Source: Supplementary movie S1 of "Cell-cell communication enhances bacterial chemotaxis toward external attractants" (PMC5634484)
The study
The authors use a PDMS microfluidic device to film how populations of E. coli swim in gradients of chemoattractants such as the amino acid aspartate. Square microchambers (1 mm x 1 mm, about 10 µm deep) each connect to a 400 µm wide main channel through one narrow inlet channel (5 µm wide, 40 µm long).

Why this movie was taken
It documents the cell-loading step that precedes the experiments. Wild-type RP437 cells expressing YFP (white, fluorescence) are suspended in M9-G medium without aspartate in the main channel. Two chambers are shown side by side, separated by a blue line: the left one was prefilled with M9-G plus 10 µM aspartate, the right one with M9-G without aspartate. The band along the top appears to be the main channel, with the inlet at each chamber's upper left (no labels in the frames). Cell density in the main channel is not matched between panels. The printed clock runs from 00:00:00 to 00:01:20 (80 s), about 0.3 s per frame. No scale bar.

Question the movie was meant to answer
How do the number and distribution of cells in each chamber change over time, and does this differ with and without aspartate?

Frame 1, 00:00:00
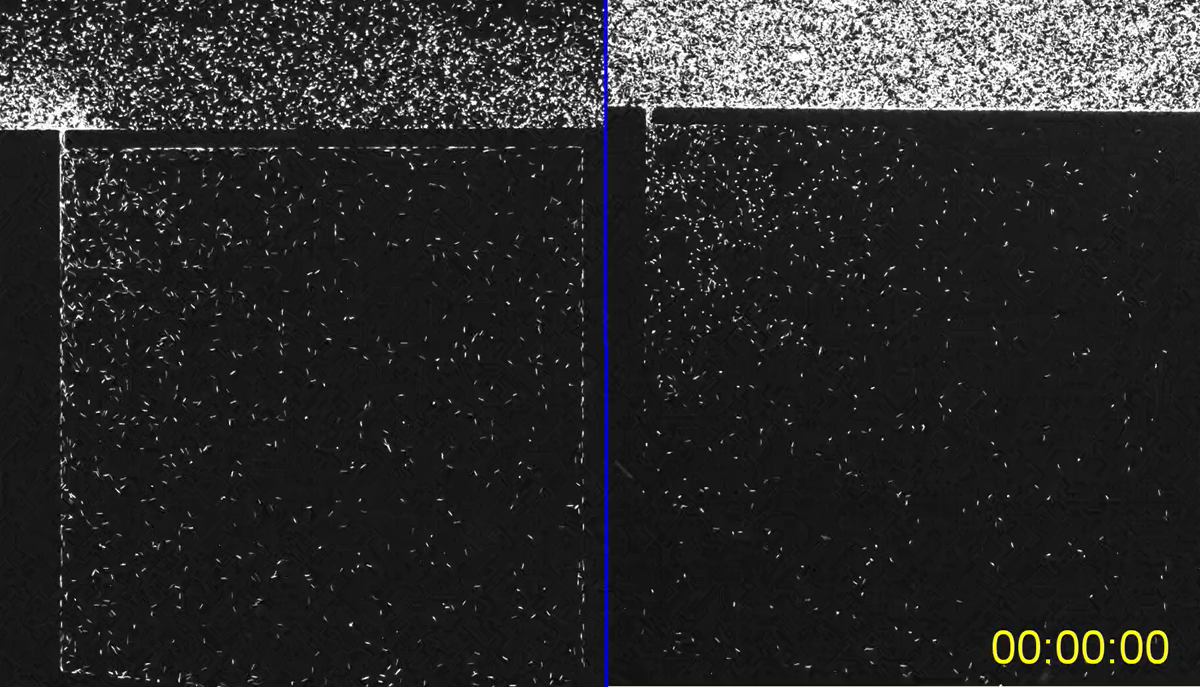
Each E. coli cell swims by run and tumble: its flagellar bundle drives a run, and clockwise motor switching triggers a tumble that reorients it. From other work, aspartate binding to the receptor Tar lowers CheA activity and so CheY-P, which lengthens runs up the gradient, while receptor methylation resets sensitivity so that the cell compares concentrations over seconds. Here aspartate should leak from the left chamber through its narrow inlet, forming a plume in the main channel that cells can climb. The right chamber offers no such cue, so entry there should depend on random swimming. The movie tests how this changes chamber filling.

Loading is already under way, since both chambers hold cells. With aspartate, cells crowd densely around the inlet mouth and inside the inlet, well above the sparser channel population, as expected for chemotaxis toward a leaking source. Without aspartate, the channel is far more crowded yet shows no comparable focus at the mouth, so cell supply alone does not explain the left cluster. Inside, the left cells reach every side and line the walls, probably because swimmers are held hydrodynamically along surfaces; the right cells remain mostly near their inlet. Earlier loading history is unknown, so entry rates cannot yet be compared.

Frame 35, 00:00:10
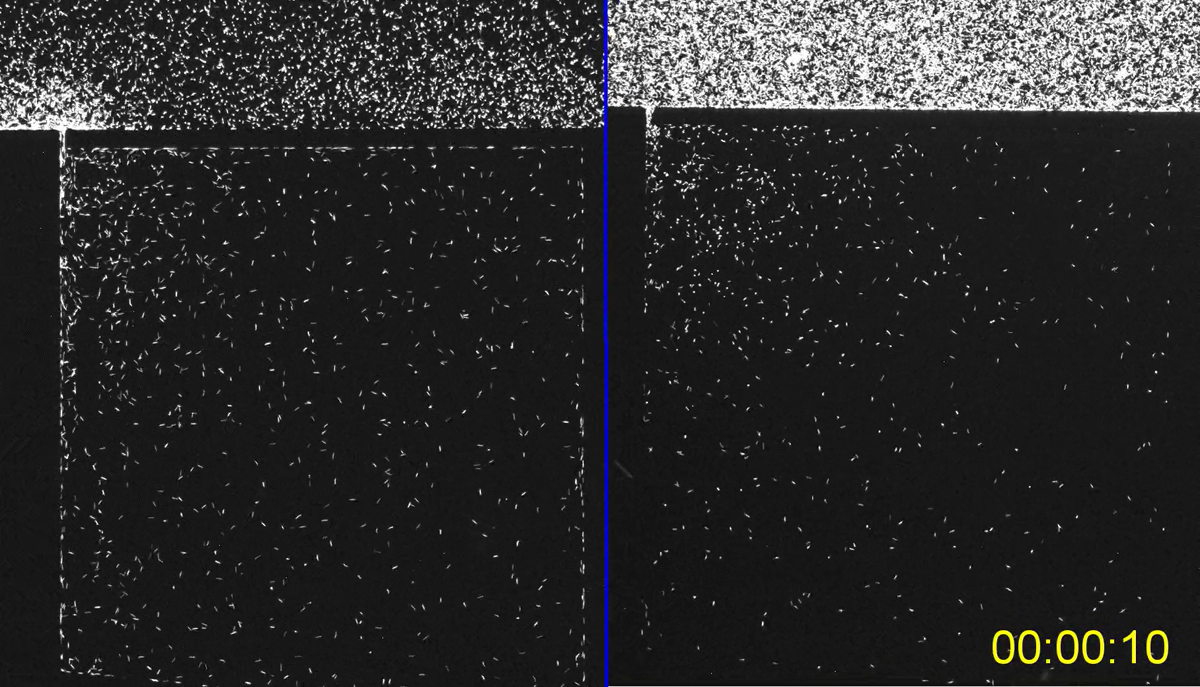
With aspartate, cells gather at the inlet mouth faster than the inlet lets them through, so over these 10 s the cluster grows and reaches farther along the channel wall on the chamber side, from about 70 to 90 µm. Channel flow probably helps set this reach. The fluid first carries the channel population away from the chamber side at nearly 20 µm/s, then almost stops, which should let the aspartate plume and the swimmers climbing it extend upstream. The surrounding channel population changes little, so this is still local recruitment. Only a few cells fit abreast in the 5 µm inlet, which likely makes it the bottleneck.

Inside that chamber, counted cells rise from about 890 to 960, a net gain of roughly 7 per second, and the far half shares in it. The adjoining wall is no more thickly lined than before, so entrants do not simply pile up there.

Without aspartate, the count stays near 620. About a third of the cells in the inlet patch hold nearly the same spot for seconds, so many are not swimming and cannot spread by themselves. One caution on my earlier comparison: that channel is so crowded that its near-saturated signal could hide a weak cluster at the mouth.

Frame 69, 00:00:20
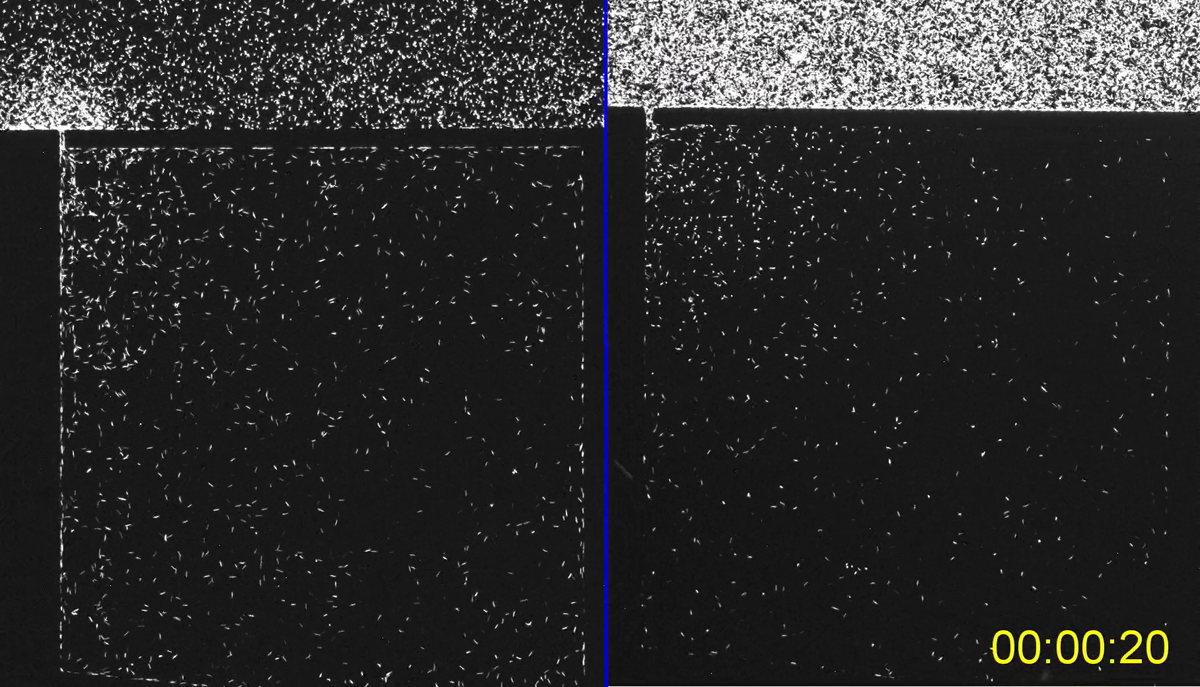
With aspartate, cells keep the mouth cluster at nearly the same reach along the channel wall, about 90 µm, while it thickens slightly outward into the almost still channel. Arrivals now probably come close to balancing cells that enter or swim away. The inlet is usually packed, and cells form a broad crowd that thins inward from the inlet corner. Counted cells rise from about 960 to 1,020, so entry continues at some 6 net per second.

Square cell-free patches repeat every 100 µm throughout both chambers, where support pillars about 45 µm wide exclude the cells. Entrants therefore spread through a lattice and also slide along pillar faces. Inside, aspartate is probably nearly uniform away from the inlet, and because it leaks outward it should fall toward the inlet. Any gradient there would steer cells inward, so the corner crowd more likely marks fresh arrivals that have not yet dispersed.

Without aspartate, cells still thin out away from the inlet corner, with no clear net gain despite the far denser channel. Supply alone therefore still does not explain the difference in filling.

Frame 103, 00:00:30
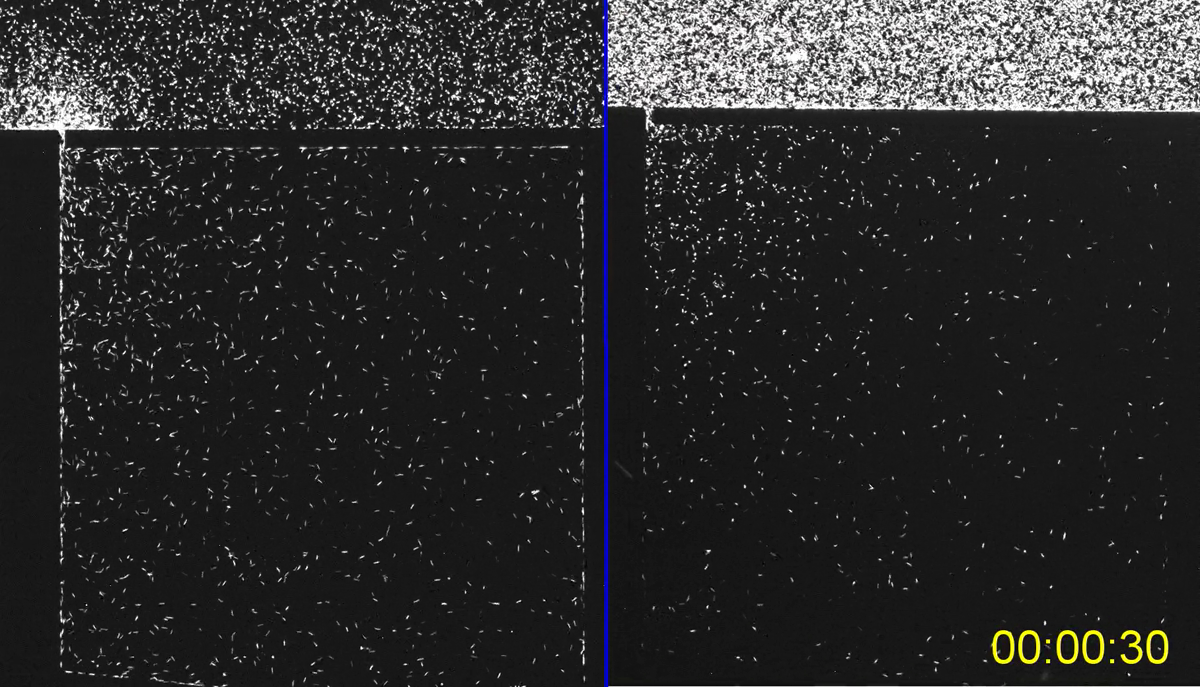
With aspartate, recruitment at the inlet mouth has settled into a sustained state: the cluster reaches about 90-100 µm, with its densest part pressed against the channel wall beside the mouth. The leak itself should be steady. Aspartate probably diffuses through the 40 µm inlet in about a second, while draining the millimetre-wide chamber through it would take hours, unless cells consume aspartate appreciably. The plume outside is less fixed, because channel flow away from the chamber side picks up to about 11 µm/s and slackens again, yet recruitment withstands this pulse.

Inside that chamber, counted cells rise from about 1,020 to 1,090, again some 7 net per second. The far half gains about a tenth, so entrants do not stay in the corner. Tracked cells swim at about 36 µm/s and can reach the far side within the movie.

Without aspartate, the count rises only slightly, by about 4%. Random entry is probably continuing, with exits offsetting much of it.

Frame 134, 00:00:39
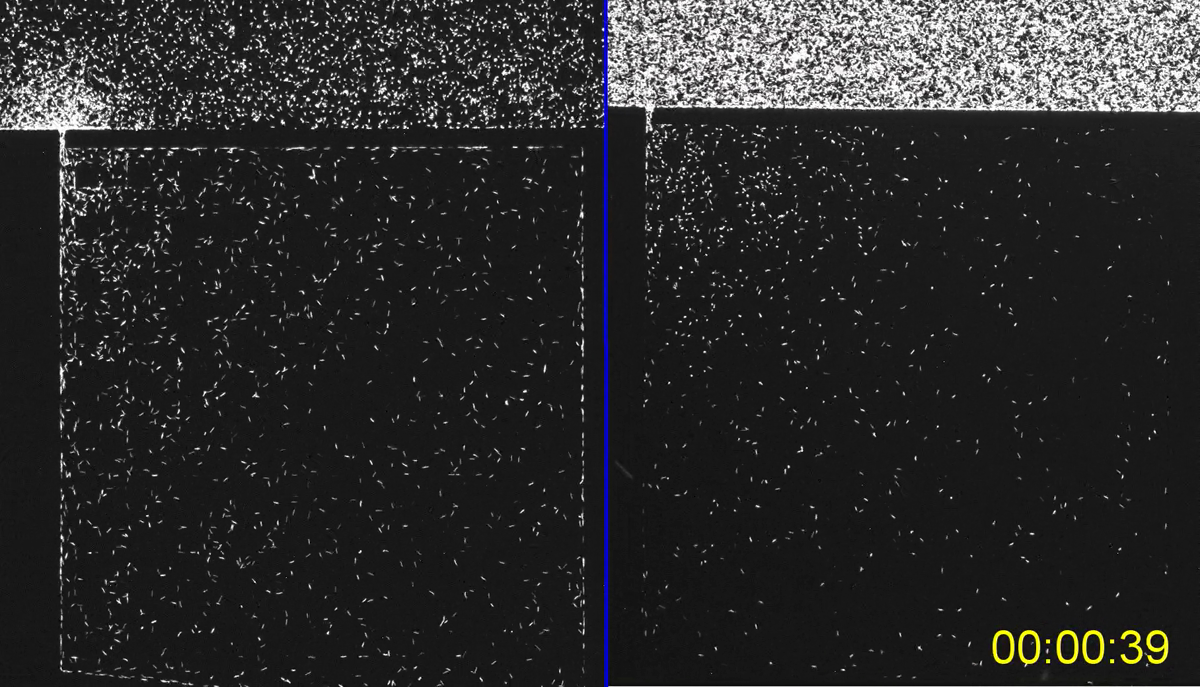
With aspartate, the system stays in its steady recruiting state while the channel flow lies almost still: cells spread the mouth cluster to roughly 100 µm, and the inlet remains packed. The cluster's outline shifts from second to second, as expected if individual swimmers keep arriving and leaving.

Inside that chamber, counted cells rise from about 1,090 to 1,160, and the far half gains about an eighth, so filling reaches well beyond the inlet corner. Cells along the two walls that meet at the inlet run at about 35-40 µm/s, and more of them head away from the inlet than toward it. The walls therefore carry entrants outward. The geometry favours this, because the inlet opens almost flush with one of these walls and emerging cells can follow it until a tumble or collision turns them inward.

Without aspartate, cells also occupy the inlet, so the passage is open there too. Yet they still thin away from its corner, with far sparser wall lining and as many wall swimmers heading toward the inlet as away.

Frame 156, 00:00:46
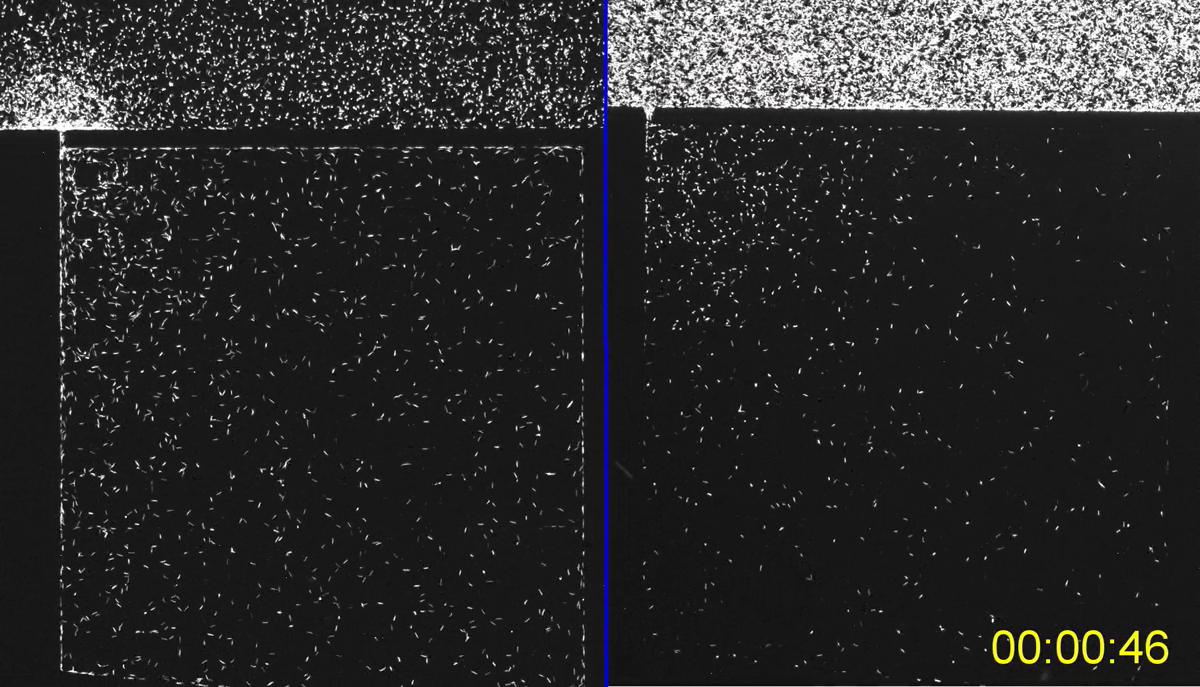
With aspartate, cells keep recruiting to the inlet without clearly enlarging the mouth cluster, so the near balance between arrival and departure persists. They still fill the chamber: counted cells rise from about 1,160 to 1,230 in 7 s, several times the second-to-second fluctuation, and the far half gains about a tenth. The bright stretches of wall lining are moving trains of swimmers. Many cells follow the wall for more than 100 µm over several seconds, mostly away from the inlet. That matches other work, in which *E. coli* moves stably parallel to walls with only occasional escapes [PMC8092623].

Without aspartate, cells keep the same sparse gradient away from their inlet corner. Random motility with a typical diffusivity of a few hundred µm²/s should smooth a patch of this size within minutes. Its persistence is partly explained by cells that do not swim, about a third of those present, while swimmers among them come and go.

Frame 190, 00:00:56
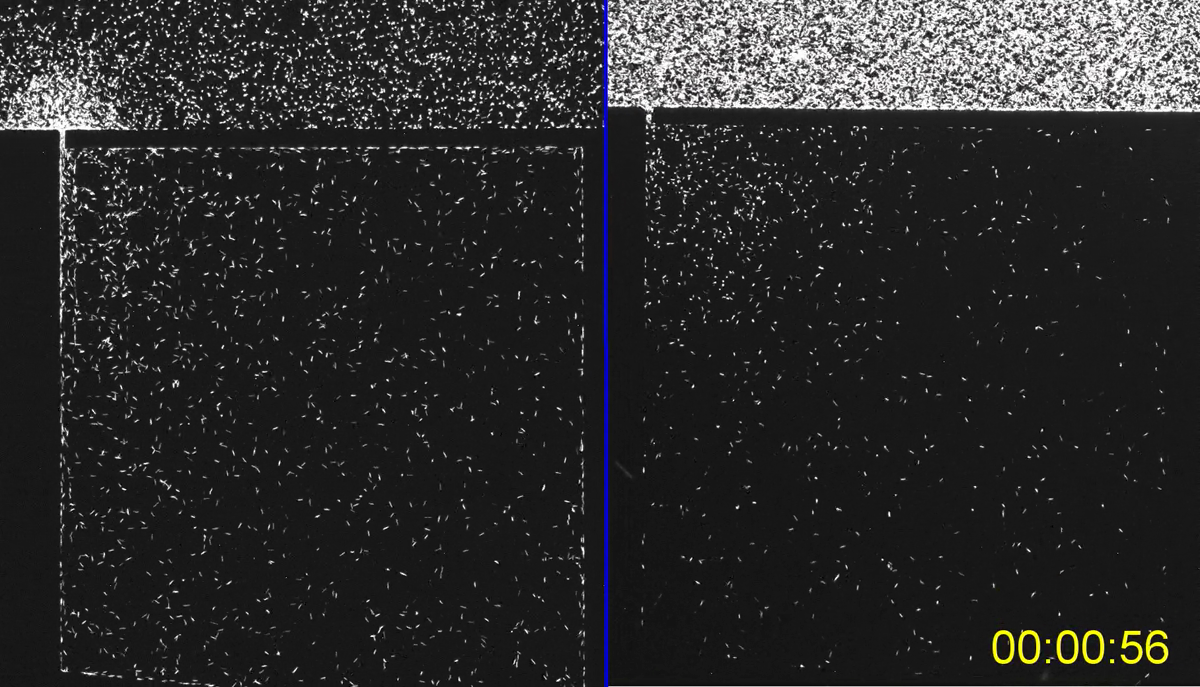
With aspartate, cells keep entering through the inlet, and inward passages outnumber exits: counted cells rise from about 1,230 to 1,290, a net 6 per second. The lining of the inlet-side wall becomes slightly thicker and more continuous near the inlet, several cells wide in places, while the mouth cluster holds its reach of about 110 µm. The far half keeps gaining, so cells leave this crowd about as fast as it is replenished. Because aspartate leaks outward, any gradient inside should steer cells inward and discourage exit. Slow seepage into the chamber may also help, since the few non-swimming cells near the inlet creep inward at up to about 0.4 µm/s.

Without aspartate, individual swimmers change position but the patch near the inlet keeps about the same extent and density. Its non-swimming cells also creep away from the inlet, more slowly the farther in they lie, as slow inflow would carry them. So inflow reaches this chamber as well and cannot explain why the other fills faster.

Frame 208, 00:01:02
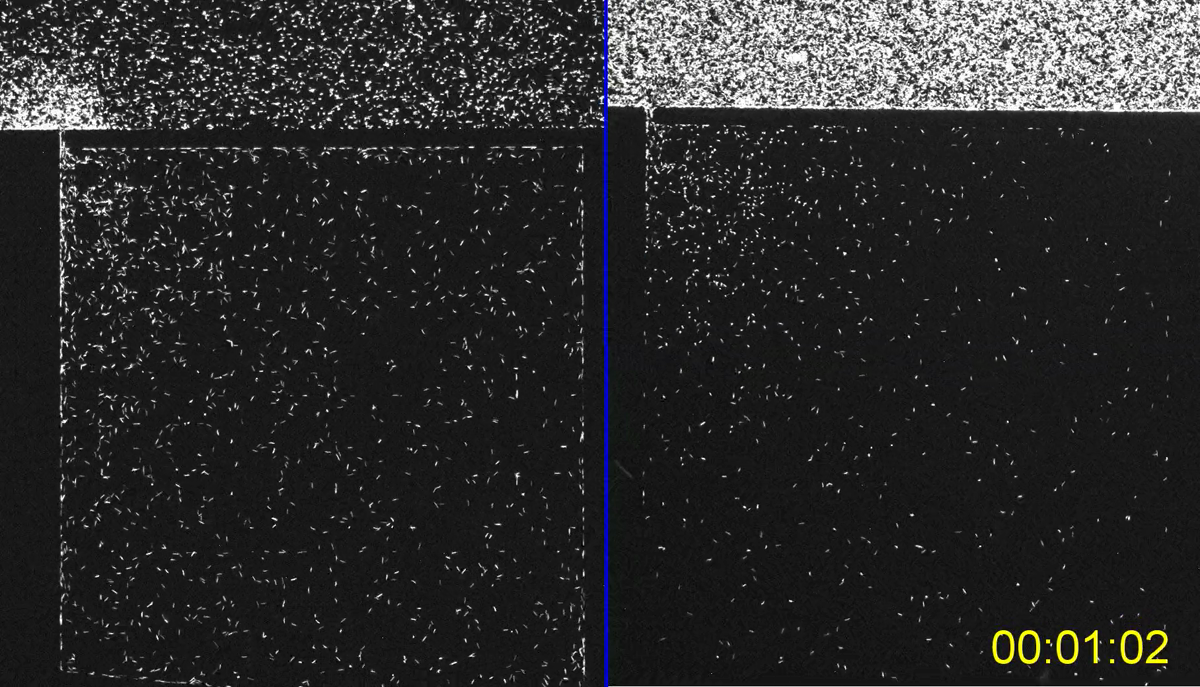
With aspartate, the mouth cluster meets renewed channel flow. Fluid moving away from the chamber side speeds up from nearly still to about 20 µm/s over these 6 s, and the cluster's upstream edge begins to retreat toward the mouth. The flow probably bends the aspartate plume downstream and carries swimmers with it.

Inside that chamber, cells keep accumulating, from about 1,290 to 1,340, with a further gain in the far half. The inlet-corner crowd looks broader and less wall-bound, reaching roughly a third of the way across, and the row of cells between the wall lining and the first pillars loosens. This would fit entrants peeling away from the wall, but the corner itself hardly gains.

The inlet looks less packed only at the end, which could be a brief gap in traffic between groups of cells but is too short to show that entry is slowing.

Without aspartate, cells keep their sparse patch near the inlet, so random entry is not visibly outpacing dispersal and exit.

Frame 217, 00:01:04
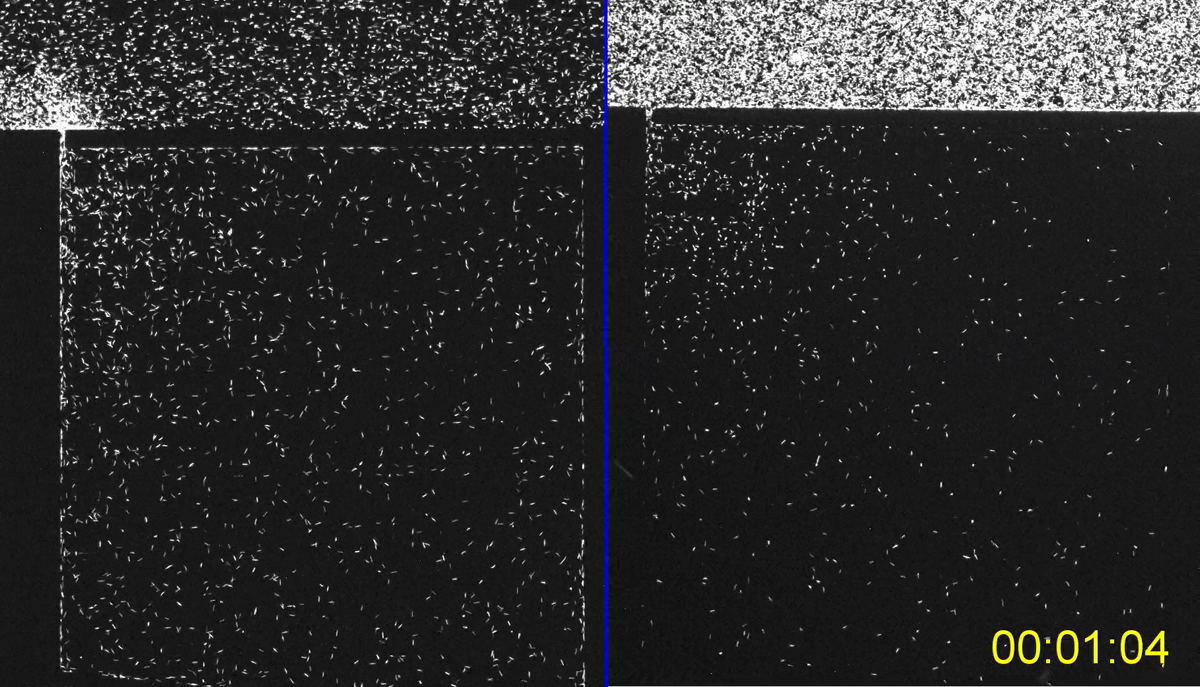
With aspartate, cells refill the inlet, so the thinning I noted at 00:01:02 was a brief gap in traffic rather than slowing entry. The passage is packed again within about a second. A cell swimming at about 35 µm/s would need just over 1 s to cross 40 µm, so a gap this short is what a queue drawing on a crowded mouth should produce. The cluster itself shrinks: channel flow away from the chamber side has reached about 26 µm/s, and the cluster's upstream edge falls back from roughly 100 to 75 µm. Its densest part now sits more squarely over the mouth, probably because only cells close to the wall and the leak resist being swept away.

Inside that chamber, cells again line the inlet-side wall closely near the inlet, so the loosening I took as support for peeling away looks like a short fluctuation. Net filling over 2 s is small but continues.

Without aspartate, the sparse patch persists with no clear gain.

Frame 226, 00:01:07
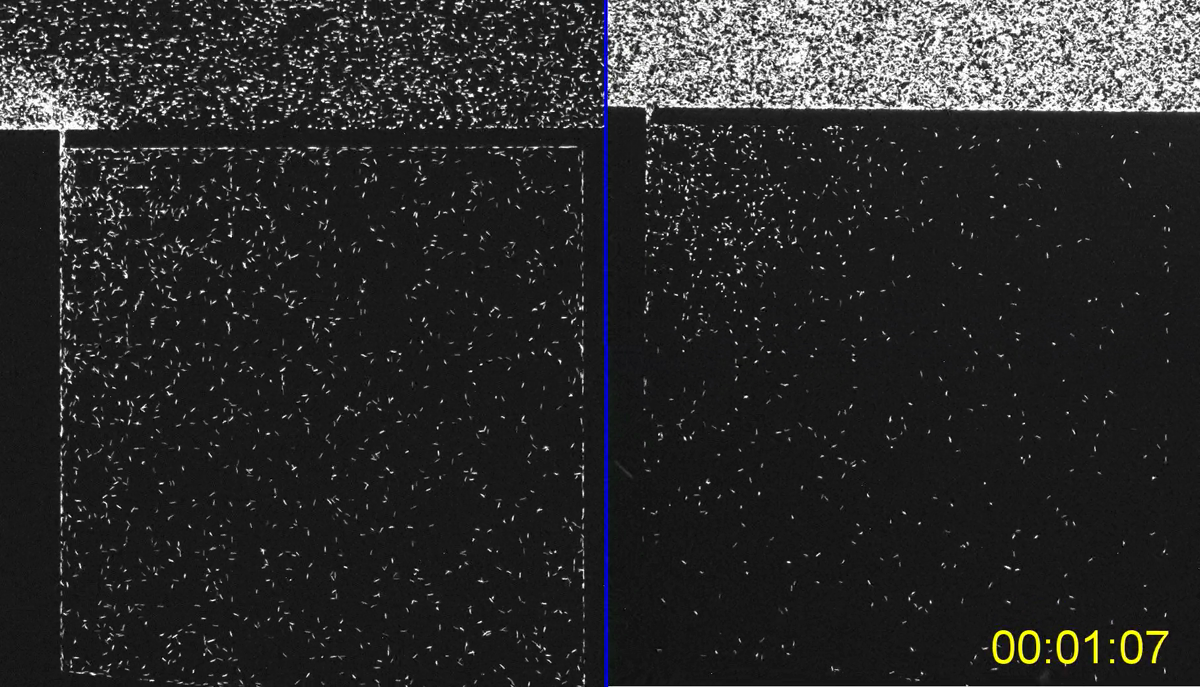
With aspartate, the mouth cluster keeps shrinking under the renewed channel flow, still about 26 µm/s, with its upstream reach now near 70 µm. Cells stay pressed along the channel wall on both sides of the mouth, probably because surface-held swimmers meet slower flow there and slide along it toward or past the opening. The inlet stays packed, so recruitment still exceeds what the passage needs. Occupancy does not show direction by itself, but the chamber gains further cells, to about 1,390, so entries must outnumber exits. Patches of cells in the inlet corner rearrange between the support pillars while the inlet-side wall stays lined, as expected if individuals turn over within a stable distribution.

Without aspartate, cells in the patch near the inlet fall into two groups. Swimmers reshuffle within seconds, while about a third of the cells hold nearly the same spot from frame to frame. Those non-swimmers give the patch much of its lasting shape.

